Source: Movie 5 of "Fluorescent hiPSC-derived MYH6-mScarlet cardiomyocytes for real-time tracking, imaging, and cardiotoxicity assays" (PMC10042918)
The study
The authors used CRISPR-Cas9 to knock the red fluorescent protein mScarlet into the MYH6 (alpha myosin heavy chain) locus of a human induced pluripotent stem cell line. They differentiate the line into cardiomyocytes and test these as a live-imaging tool for differentiation, biomaterials and drug toxicity.

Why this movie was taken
It belongs to a set of time-lapse movies of reporter cardiomyocytes, each with one of five drugs with known cardiac side effects, or with vehicle. Here the drug is sunitinib, a multi-targeted kinase inhibitor, at 20 µM (printed in the frames). Red is mScarlet, expressed in cardiomyocytes; it is linked to MYH6 through a 2A peptide that is cut only partly, so much of it remains fused to myosin. Single panel, live wide-field-type fluorescence imaging in an automated incubator microscope. The printed clock runs from 0 to 120 hours; the frame interval is not stated, and there is no scale bar in the frames shown.

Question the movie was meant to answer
Do the shape and mScarlet signal of cardiomyocytes change during sunitinib exposure, and if so how and when?

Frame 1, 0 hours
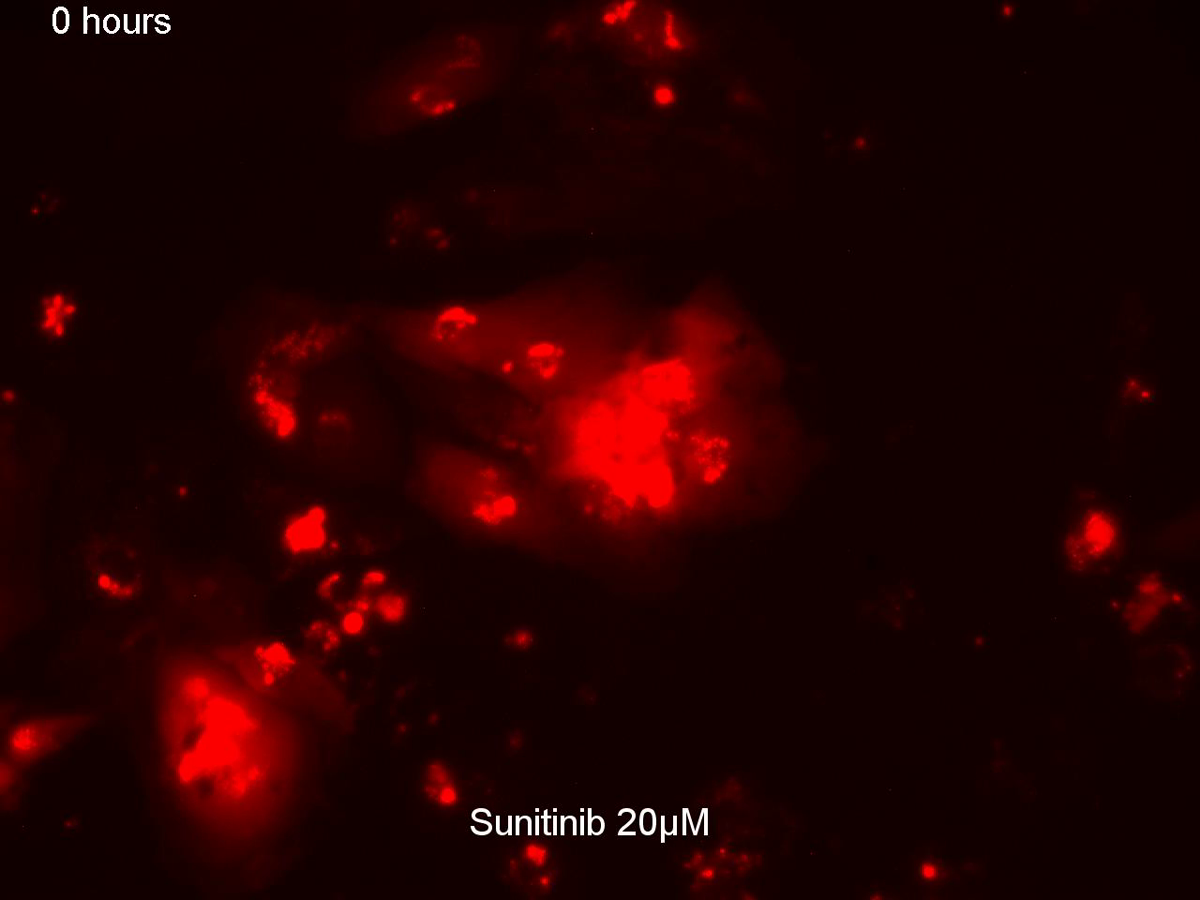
These are human iPSC-derived cardiomyocytes that report their own contractile programme: mScarlet is made from the MYH6 locus, so its signal tracks production of alpha myosin heavy chain, the sarcomere's motor. Because the 2A peptide is only partly cut, some mScarlet should ride on myosin and some should be free in the cytoplasm. Healthy cardiomyocytes lie spread and flat, couple to neighbours and spend large amounts of mitochondrial ATP on beating. Sunitinib blocks VEGF, PDGF and KIT receptors, and in other work it also inhibits AMPK, damages mitochondria and accumulates in lysosomes. At 20 µM it is far above typical plasma levels, so acute toxicity is likely.

At the start, the central group and one near the lower left still contain spread cells with diffuse cytoplasmic mScarlet, suggesting intact membranes, while their saturated cores are probably piled-up cells. Expression is uneven, and many cells are barely visible. Several carry bright granules clustered in arcs, probably around the nucleus; these may be mScarlet in lysosomes, where this acid-tolerant protein can persist, or aggregates. Small, compact bright bodies between the groups are probably rounded or dead cells and fragments. As they are present at time zero, they cannot readily be blamed on prolonged drug exposure. Striations are not resolved, and one frame cannot show beating.

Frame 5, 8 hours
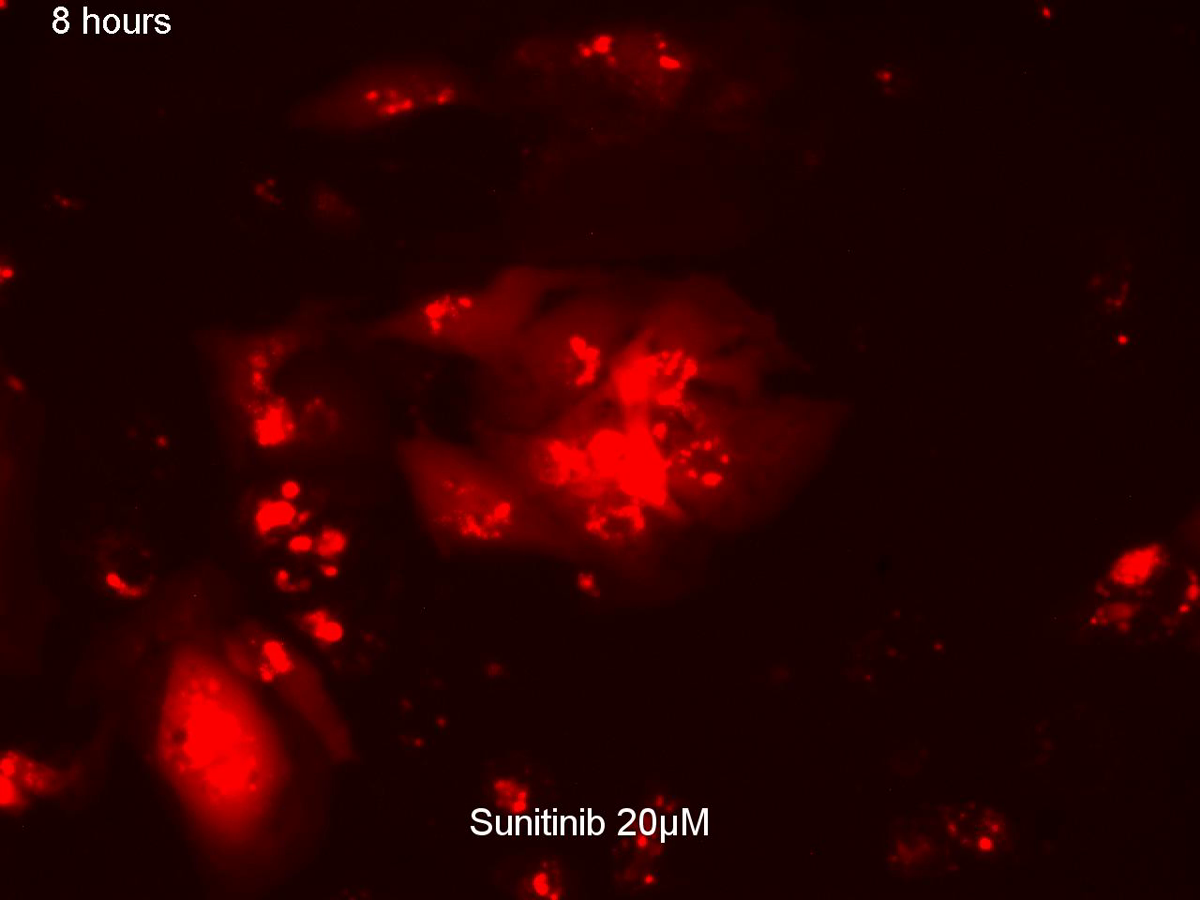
Eight hours into sunitinib, the cardiomyocytes are remodelling rather than dying en masse. Most of the larger cells keep diffuse mScarlet, so their membranes are probably still intact. In the central group, the cells now stand out as separate angular bodies with narrow dark clefts between some of them, and the saturated core breaks into distinct cells and granules. This could be early retraction and weakening of cell contacts, though sharper focus probably contributes and ordinary movement is possible.

The large lower-left cell becomes a smoother spindle with small round dark inclusions. These exclude mScarlet and may be vacuoles, which would fit sunitinib, a weak base, being trapped in lysosomes, but similar dark areas were present at the start. Perinuclear granules also look rounder and more separate in several cells.

Some small granule clusters move while staying together, so not all the compact bodies need be dead, as I suggested earlier; some may be inclusions inside dim, motile cells.

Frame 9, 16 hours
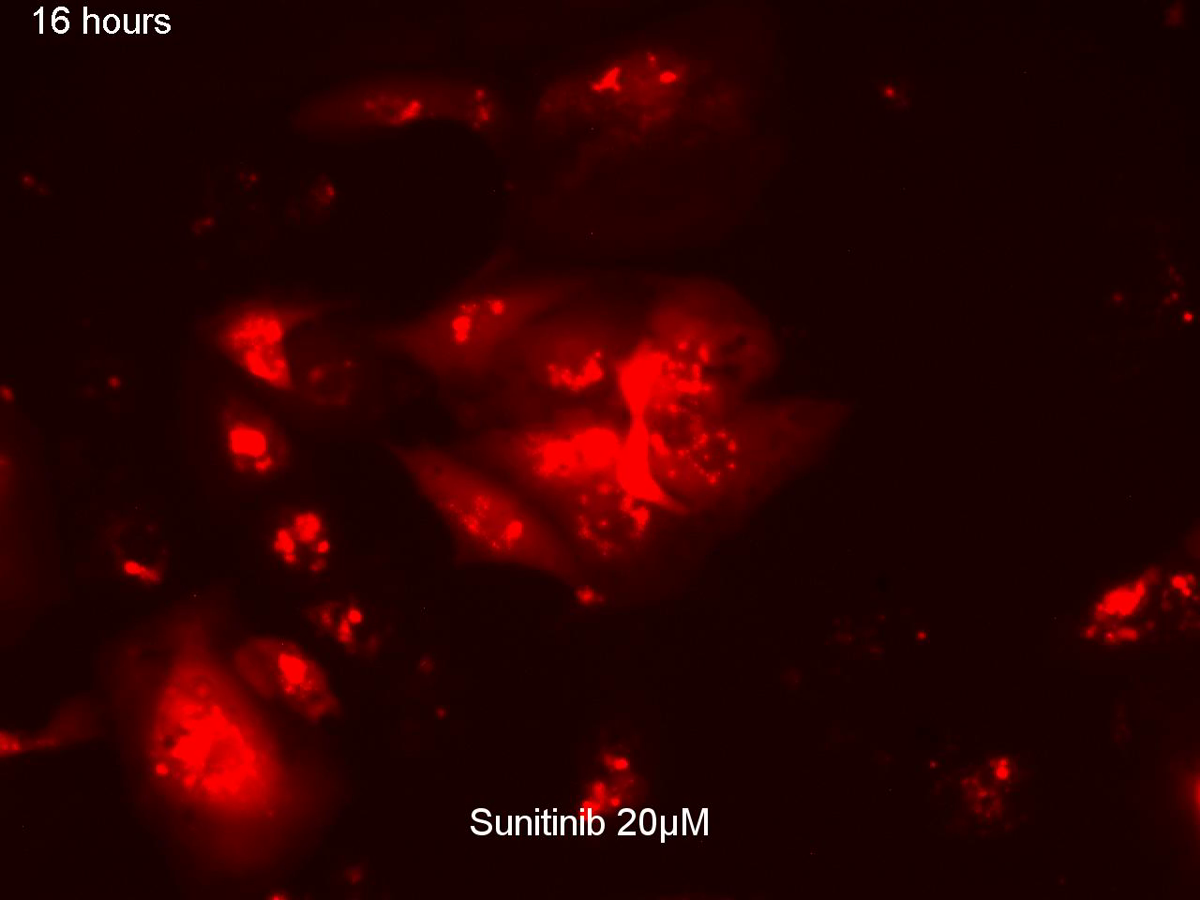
The cardiomyocytes are now pulling in their edges while still holding their cytoplasm, which points to weakening adhesion or changing cytoskeletal tension rather than membrane rupture. The small spindle cell beside the large lower-left one draws in its long tail and becomes a short oval, with diffuse mScarlet still inside. In the central group, the lower-left cell narrows, its free edge turns concave and the cleft beside it widens; the upper-right cell loses its pointed margin. Between them, a very bright cell thins to a waist, as if stretched between two attachments. Energy loss or kinase inhibition at adhesions could underlie this, but the vehicle-treated cells in this series also pull in their sheets during the first day, so edge retraction alone is not evidence of drug injury.

Granules gather into compact rosettes in the dim cells on the left, and ring a dark, probably nuclear, area in the central group, supporting an intracellular, possibly lysosomal, location. The large lower-left cell turns more granular and loses its smooth spindle outline, while its dark inclusions become less distinct, weakening my suggestion of progressive vacuolation.

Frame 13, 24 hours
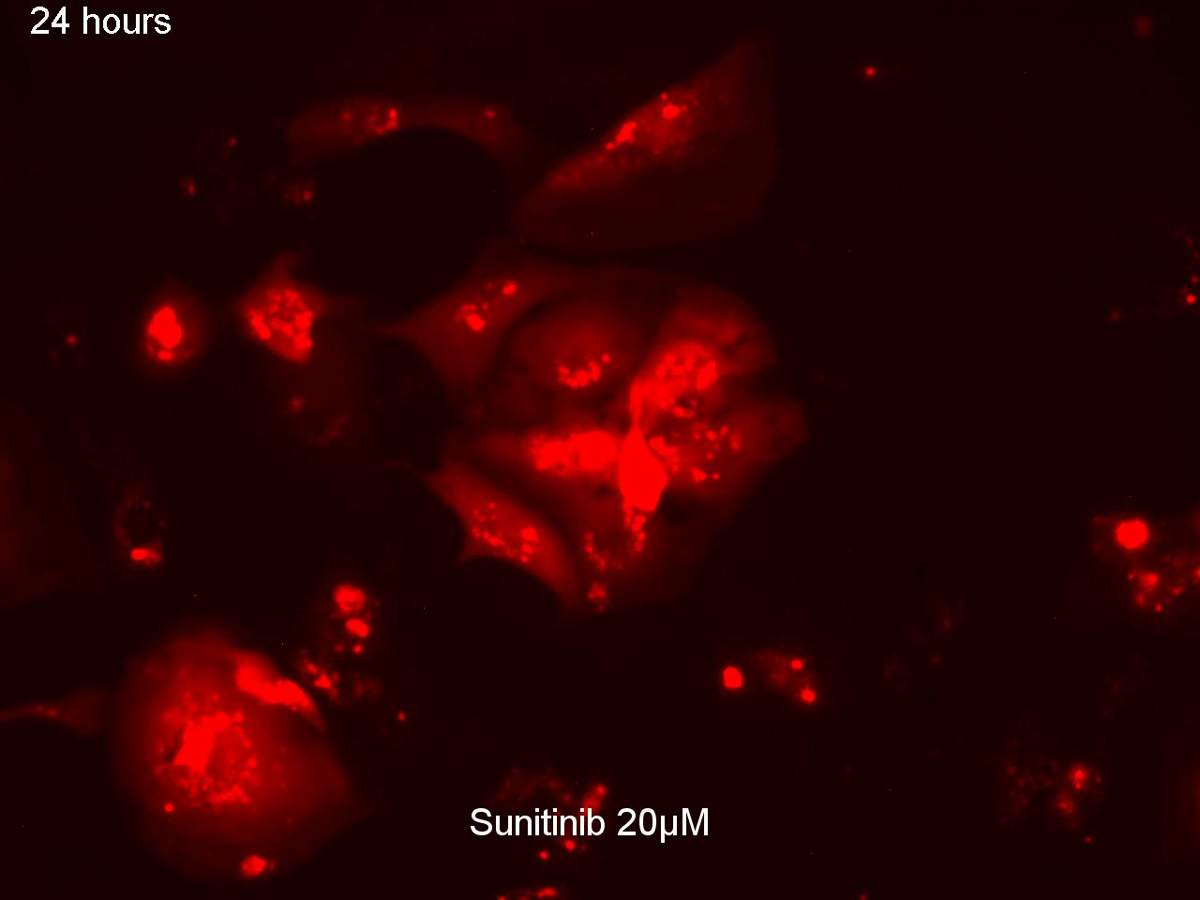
At 24 hours the cardiomyocytes are still changing shape without widespread loss of mScarlet, so most membranes probably remain intact. Retraction continues at several free edges: the central group's right-hand point shortens, and its lower-left cell pulls in one end, leaving a thin strand and a deeper concave border, as expected when tension exceeds adhesion. The spread cell above the group, until now a faint sheet, becomes a somewhat brighter, sharp-edged wedge while covering about the same area, so better focus may explain it as well as local thickening. The waisted cell shifts most of its contents into its lower lobe, leaving a thin tether above; it looks like a cell-body shift rather than tearing.

Retraction is not universal, however: the large lower-left cell broadens, while its small neighbour narrows into a bright strip against its edge. Several granule clusters travel intact, one about a cell length up the left side with a faint halo. This supports live, motile carriers, possibly non-myocytes that engulfed mScarlet debris, and shows that not all movement here is drug injury.

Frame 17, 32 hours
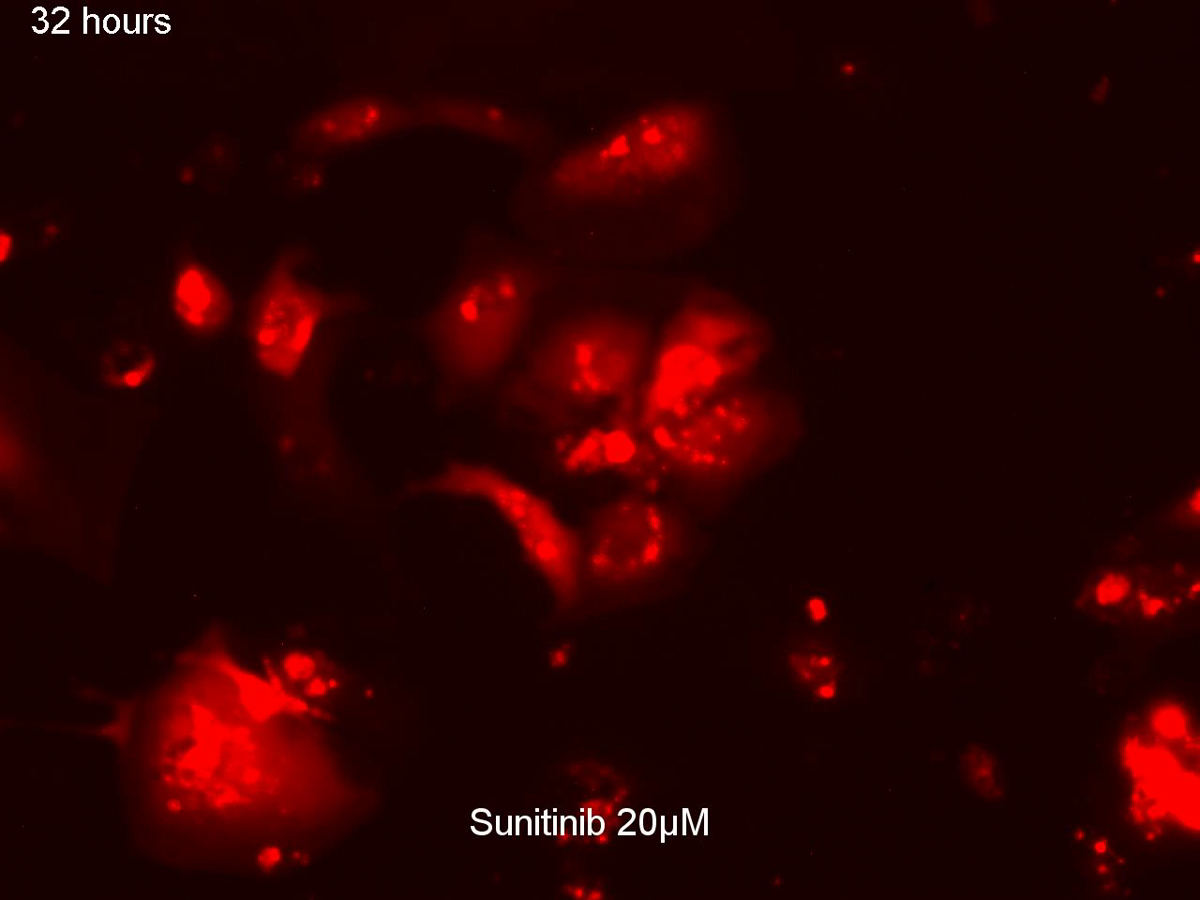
The cardiomyocytes' retraction now breaks up the central group, and the first abrupt loss of mScarlet accompanies it. By 28 hours the waisted cell has let go of its upper attachment and its lower lobe is a compact body; by 32 hours that lobe is gone, and the bright elongated cell beside it has shrunk to a round body and some granules. Over a third of the signal from this part of the group vanishes in those four hours. That is too fast for protein turnover and fits rupture or detachment, so what I called a cell-body shift probably preceded the cell's failure.

The remaining cells shrink around their granules and separate: the upper-left one loses its long point and becomes an oval, the lower-left one narrows to a bright crescent still anchored at its tips, and a cell below stands alone with a ring of granules. This fits contraction outlasting adhesion, as energy stress or kinase inhibition could cause. The cell above the group draws its mScarlet into a bright core with a dim skirt, so its local brightening probably reflects thickening, not new MYH6 expression.

The saturated mass at the lower right edge appears too abruptly for new synthesis; it probably entered from outside as a contracted cell clump. The large lower-left cell still holds diffuse mScarlet, and granule carriers keep moving, so death is not general.

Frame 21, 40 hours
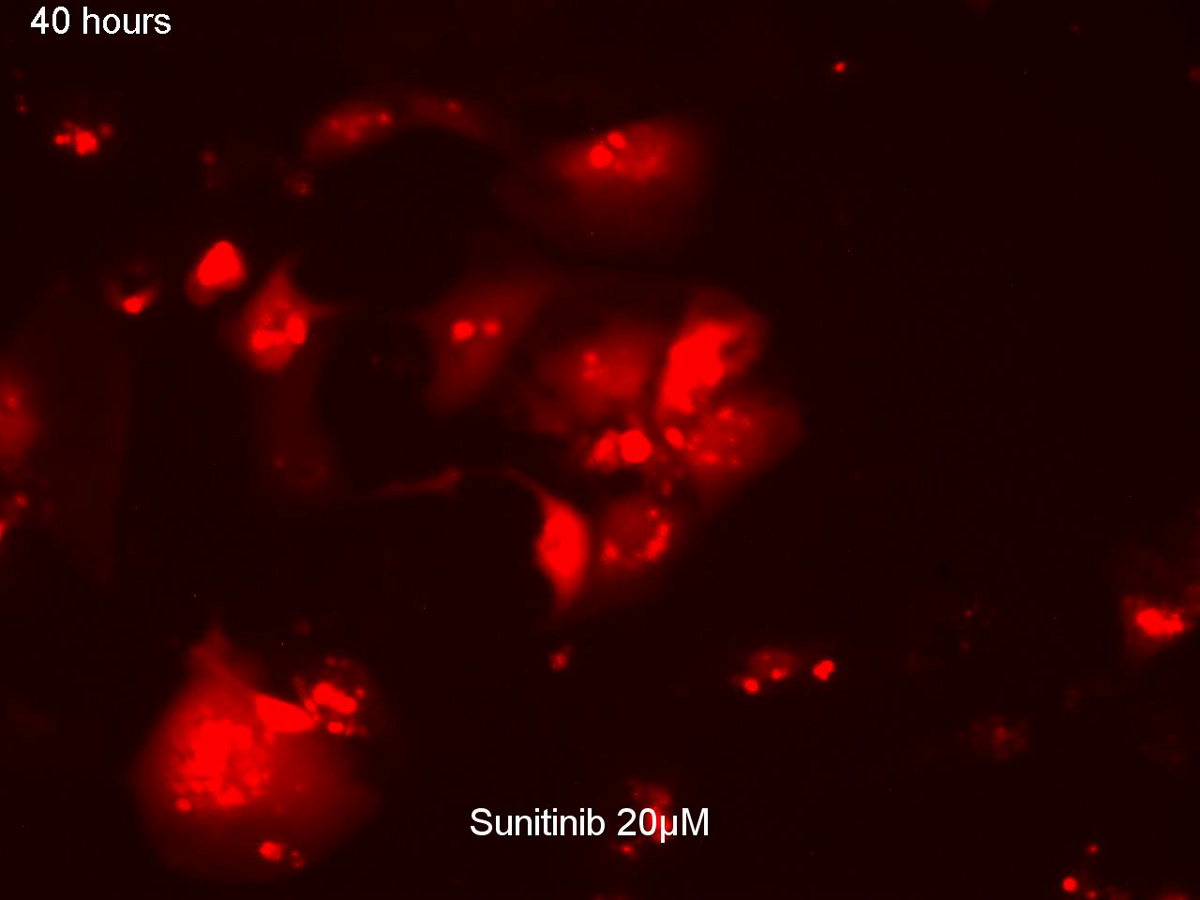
The cardiomyocytes' retraction has become selective: one cell collapses while most of its neighbours hold their place. The crescent at the lower left of the central group draws its cytoplasm into a compact body at one end, mostly within the first four hours, leaving a long thin strand with a small swelling. Its far tip seems still stuck down while tension empties the process. The large lower-left cell also loses its side projection, but keeps its diffuse mScarlet and so probably its membrane.

The upper-left cell of the group, by contrast, becomes angular again with a faint extended margin, so "breaks up" was too strong; some retraction is reversible.

Granules in this cell, and in others to the left and above, become fewer, larger and rounder. That suggests merging lysosomes or coalescing aggregates, consistent with sunitinib's lysosomal effects, although focus could contribute.

The saturated lower-right clump shrinks from view and is gone by 40 hours, supporting a mobile or loosely attached mass, not local cardiomyocyte lysis.

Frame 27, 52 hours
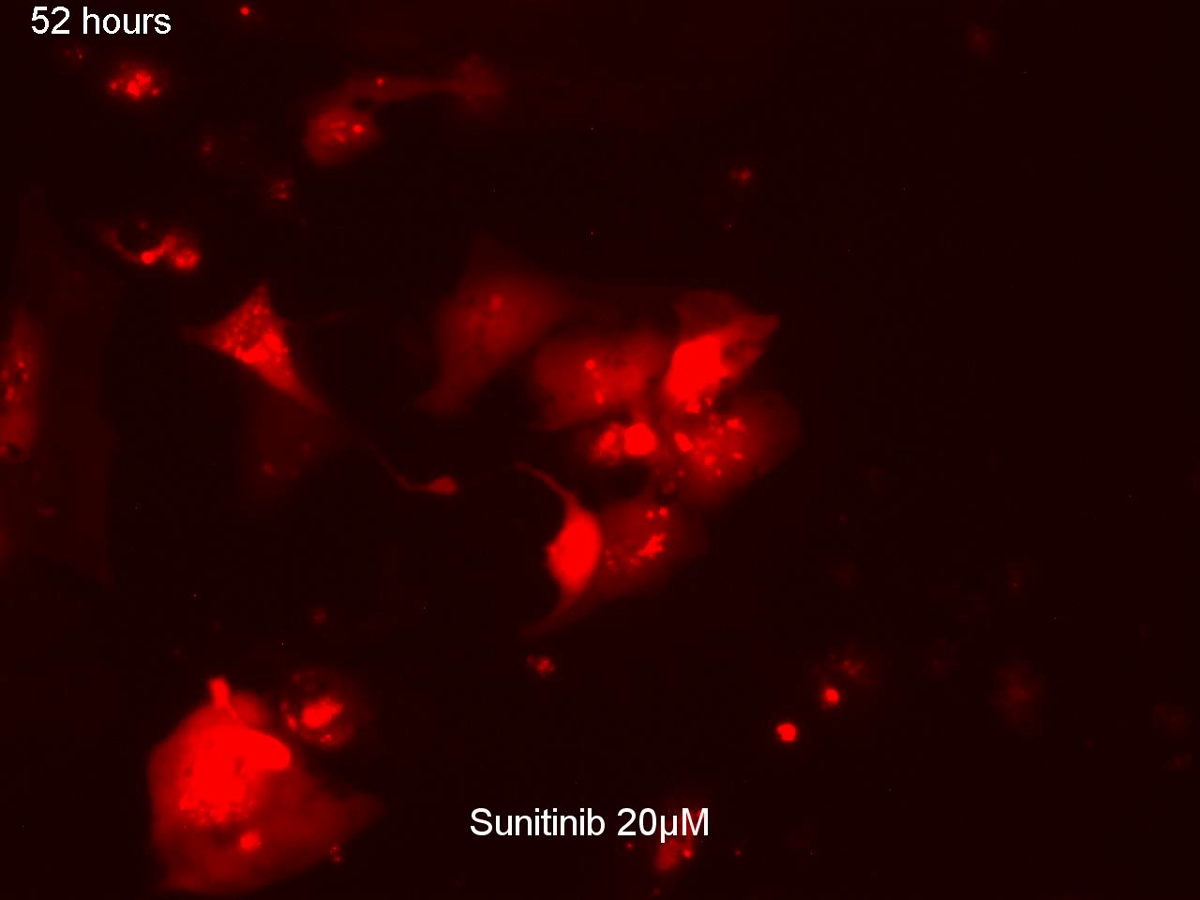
One cardiomyocyte now shows a full death sequence. The cell above the central group, already drawn in to about two-thirds of its 24-hour area by 40 hours, halves its area again by 44 hours and becomes a bright sphere studded with protrusions; it is gone by 48. Its total signal is preserved as it rounds, so the brightening is concentration of existing protein, and the loss comes only afterwards. This fits apoptotic blebbing followed by detachment. Without a death marker, apoptosis remains inferred, and lysis instead of detachment is possible.

Its neighbours mostly persist. The crescent's compact body regrows a lower tail, so it retains a working cytoskeleton. The old strand loses its last faint link to that cell but stays attached at its far end to the dim cell left of the group; this end shifts upward as the dim cell and the small cell over it, now triangular, change shape. The large lower-left cell becomes slightly brighter as its margin sharpens and draws in, probably thickening, while its small neighbour rounds against it.

My granule-merging idea needs qualifying: the upper-left cell's two large granules converge, then largely disappear, whereas the small left cell's break into many fine ones. Turnover, dispersal or focus could explain this, so coalescence is not a one-way response.

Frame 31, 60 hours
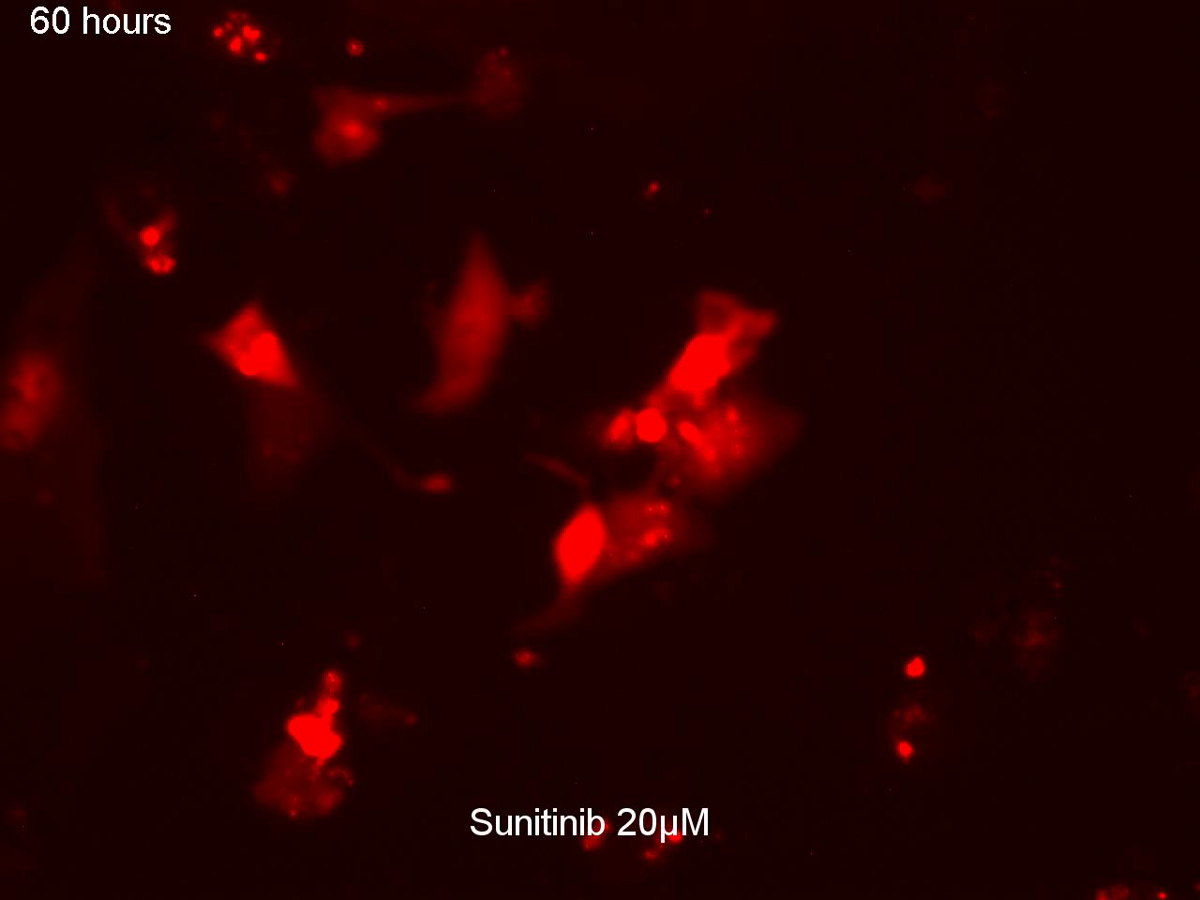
The large lower-left cardiomyocyte now collapses, so the thickening I noted at 52 hours probably preceded failure. Over the first four hours it contracts as a whole: its borders turn concave between corners that still seem anchored, and mScarlet concentrates in its core. By 60 hours its sheet of diffuse mScarlet is gone, leaving a dense irregular mass, a chain of round bodies and a dim, ragged granular patch. So much signal vanishing from a cell this size points to membrane rupture releasing soluble mScarlet, or to partial detachment, with myosin-bound or aggregated protein perhaps persisting in the residue. Its round neighbour is no longer distinct, so the dense mass could belong to either cell.

The central group also loses a spread cell between 56 and 60 hours, while the upper-left cell narrows to a spindle with a side stub, perhaps because their contact failed. The former crescent cell and its neighbour persist, so death remains cell-by-cell, on a timescale of hours.

